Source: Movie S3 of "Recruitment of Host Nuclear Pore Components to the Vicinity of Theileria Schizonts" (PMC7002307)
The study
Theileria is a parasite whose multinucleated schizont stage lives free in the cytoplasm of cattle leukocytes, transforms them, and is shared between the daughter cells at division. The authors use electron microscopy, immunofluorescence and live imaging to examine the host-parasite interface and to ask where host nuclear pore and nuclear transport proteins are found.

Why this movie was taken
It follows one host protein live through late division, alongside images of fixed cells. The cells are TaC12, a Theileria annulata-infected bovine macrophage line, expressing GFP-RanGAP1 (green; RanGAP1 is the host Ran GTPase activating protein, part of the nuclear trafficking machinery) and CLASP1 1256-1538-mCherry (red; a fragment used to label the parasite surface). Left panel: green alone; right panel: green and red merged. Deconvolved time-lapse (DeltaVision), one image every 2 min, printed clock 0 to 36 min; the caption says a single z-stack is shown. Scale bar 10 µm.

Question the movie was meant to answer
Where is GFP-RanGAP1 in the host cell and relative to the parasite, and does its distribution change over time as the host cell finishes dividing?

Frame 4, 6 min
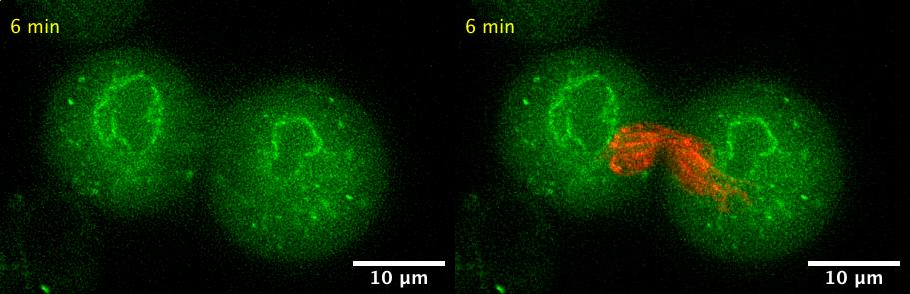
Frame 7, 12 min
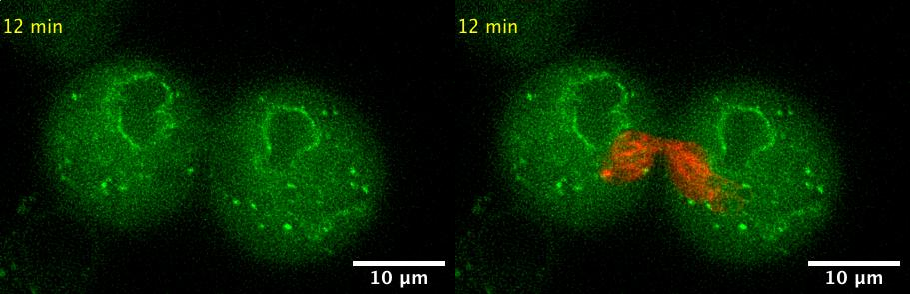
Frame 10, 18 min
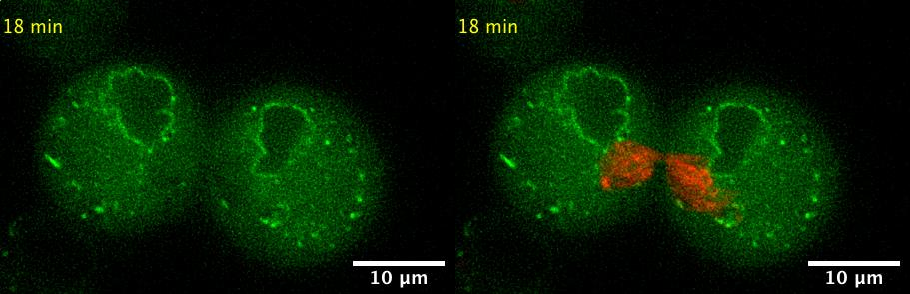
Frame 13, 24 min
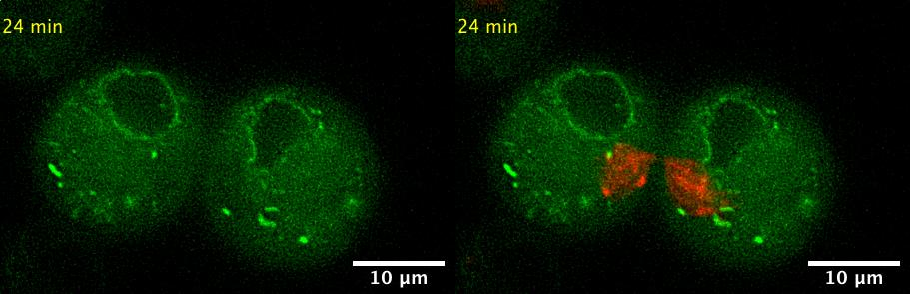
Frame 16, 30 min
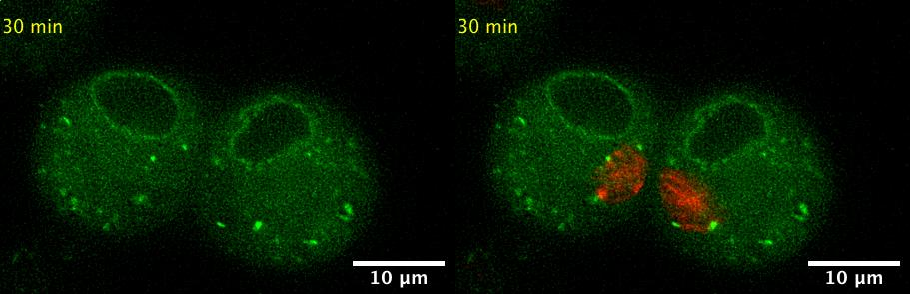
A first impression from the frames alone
A RanGAP1 patch may be left on the parasite when the nucleus pulls away. Seen: at 14-20 min the first nucleus's RanGAP1 rim tapers to a point touching the schizont shoulder. By 22-24 min the nucleus has rounded up and retracted, and a discrete RanGAP1 spot is on the parasite at that place. It brightens by 24-26 min and then stays with the parasite. Established: annulate lamellae and nuclear envelope are continuous through the ER. Inference: pore-bearing membrane could pass from envelope to parasite surface by contact and retraction, a different route from capture of free cytoplasmic annulate lamellae. A cytoplasmic assembly arriving at the same place is the main alternative.

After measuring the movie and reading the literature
Pore-protein spot stays as nucleus leaves the parasite
In one of two daughter cells in one movie, a spot of a nuclear-pore-associated protein stayed on the parasite where the rounding nucleus had just touched it, but spots also form where no nucleus touches, so whether it came from the nuclear envelope is untested.

The test that would settle this, following rim protein alone onto the parasite, cannot be run on a single-slice movie, and the only available repeat failed: of two nuclei that touched the schizont and withdrew, one left a lasting spot.

When an infected macrophage finishes dividing, RanGAP1, which marks pore-bearing membranes, goes first to the re-forming envelope, then to cytoplasmic puncta, then to the schizont surface; the source paper says so for this movie. The first reader asked whether some parasite signal is left behind by the nucleus itself.

The sequence described is there. From 14 to 20 min the first daughter's rim tapers to a point against the schizont's shoulder. At 22 min a dark gap opens and a spot remains, staying near the same place on the schizont to 30 min and present at 36 min. It is not noise, bleaching or saturation. One correction: a bead is already at the tip at 18 min, before the nucleus rounds up.

Its origin is unsettled. While touching, the bead carries about the signal of a bright rim stretch, which fits a remnant. After separation it rises about 2.5-fold, which at first looked like capture of cytoplasmic material. A control removes that argument: a spot on the other half that no nucleus touches changes up to 2.75-fold in one 2-min step, and focus proxies drift during the event. The rise may be movement through the slice.

Contact is not needed for a spot in this cell pair: at least three edge sites gain spots with no nucleus beside them. Fixed SIM stacks of another pair show RanGAP1 between schizont lobes, many away from the nucleus. Contact may still have mattered at this one place: a random edge site has such a spot 4.3% of the time, but this site was chosen after looking.

The nearest precedent outside Theileria is in HeLa cells in G1, where annulate lamellae foci attach to the envelope, detach and reattach, with photoconversion showing delivery to the envelope and none detected outward. That lowers the transfer reading without excluding it.

My commitment: a cytoplasmic assembly docked or formed at the junction and retained by the schizont (about 60%); a spot already on the parasite moving into focus (about 20%); an envelope remnant (about 15%). FIG S5 prints 16 and 24 min without comment. What is new is the place and time of one spot.

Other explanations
(1) Envelope-derived remnant left at the contact, about 15%. For: spatial and temporal coincidence; bead at the rim tip before separation; its signal while touching (2162) matches a bright rim stretch (90th percentile 2155). Against: 1 of 2 contacts only; at least 3 contact-free spot sites; in uninfected HeLa, NE-photoconverted mEos2-Nup133 did not detectably reach the cytoplasm (PMC13180977), though that concerns interphase without pulling. The later brightening is not usable evidence either way. (2) A spot already on the parasite above or below the slice comes into plane as nucleus and schizont change shape, about 20%. For: single z-section; red area, red texture and rim contrast drift during the event; contact-free spots flicker as strongly. Against: position on the parasite is steady and a bead is visible at the tip beforehand. (3) Noise, bleaching, saturation or registration, under 3%: the spot is found in ten consecutive frames (10-19), well above local variation, while mean green in the cell falls from 68 to 48.

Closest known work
Nearest: PMC7002307 (source, opened): same cell and the general reassociation of RanGAP1 with the schizont; what is left is only the position and timing of one spot at a nuclear contact. PMC13180977 (opened in passages): in live HeLa cells in G1, annulate lamellae foci attach to, detach from and reattach to the envelope before fusing; photoconversion supports cytoplasm-to-envelope transfer, none detected outward. Same: focus at the rim that can separate. Differs: no parasite, opposite net direction, 3 s stacks. PMC4671610 (opened in passages): SUMO1-RanGAP1 localises to annulate lamellae, often ER-continuous, reassembling at the end of mitosis; no parasite, no contact transfer. PMC8096294 (opened in passages): review by the same group; annulate lamellae realign close to the schizont after cytokinesis. Abstract openings only: PMC4967450 (annulate lamellae insert into the envelope in fly embryos), PMC8716781 and PMC11040503 (cytoplasmic nucleoporin assemblies and pore homeostasis in mammalian cells).

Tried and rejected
Brightening after separation as proof of cytoplasmic capture: my own first argument, dropped, because a contact-free spot changes up to 2.75-fold in one step. Second-daughter contact as a repeat: failed, no persistent spot. Coincidence as significant: 4.3% per site but post hoc, 1 of 2 contacts. Bleaching or saturation as cause of brightening: rejected. Frame repeats: none. Tracing an incoming punctum: not possible at 2 min in one slice. Movie S4 as a repeat: rejected, Ran fills the nucleus. The first half's late upper-right spot (frames 16-18) was left out of the contact-free count because the rim had touched that shoulder earlier.

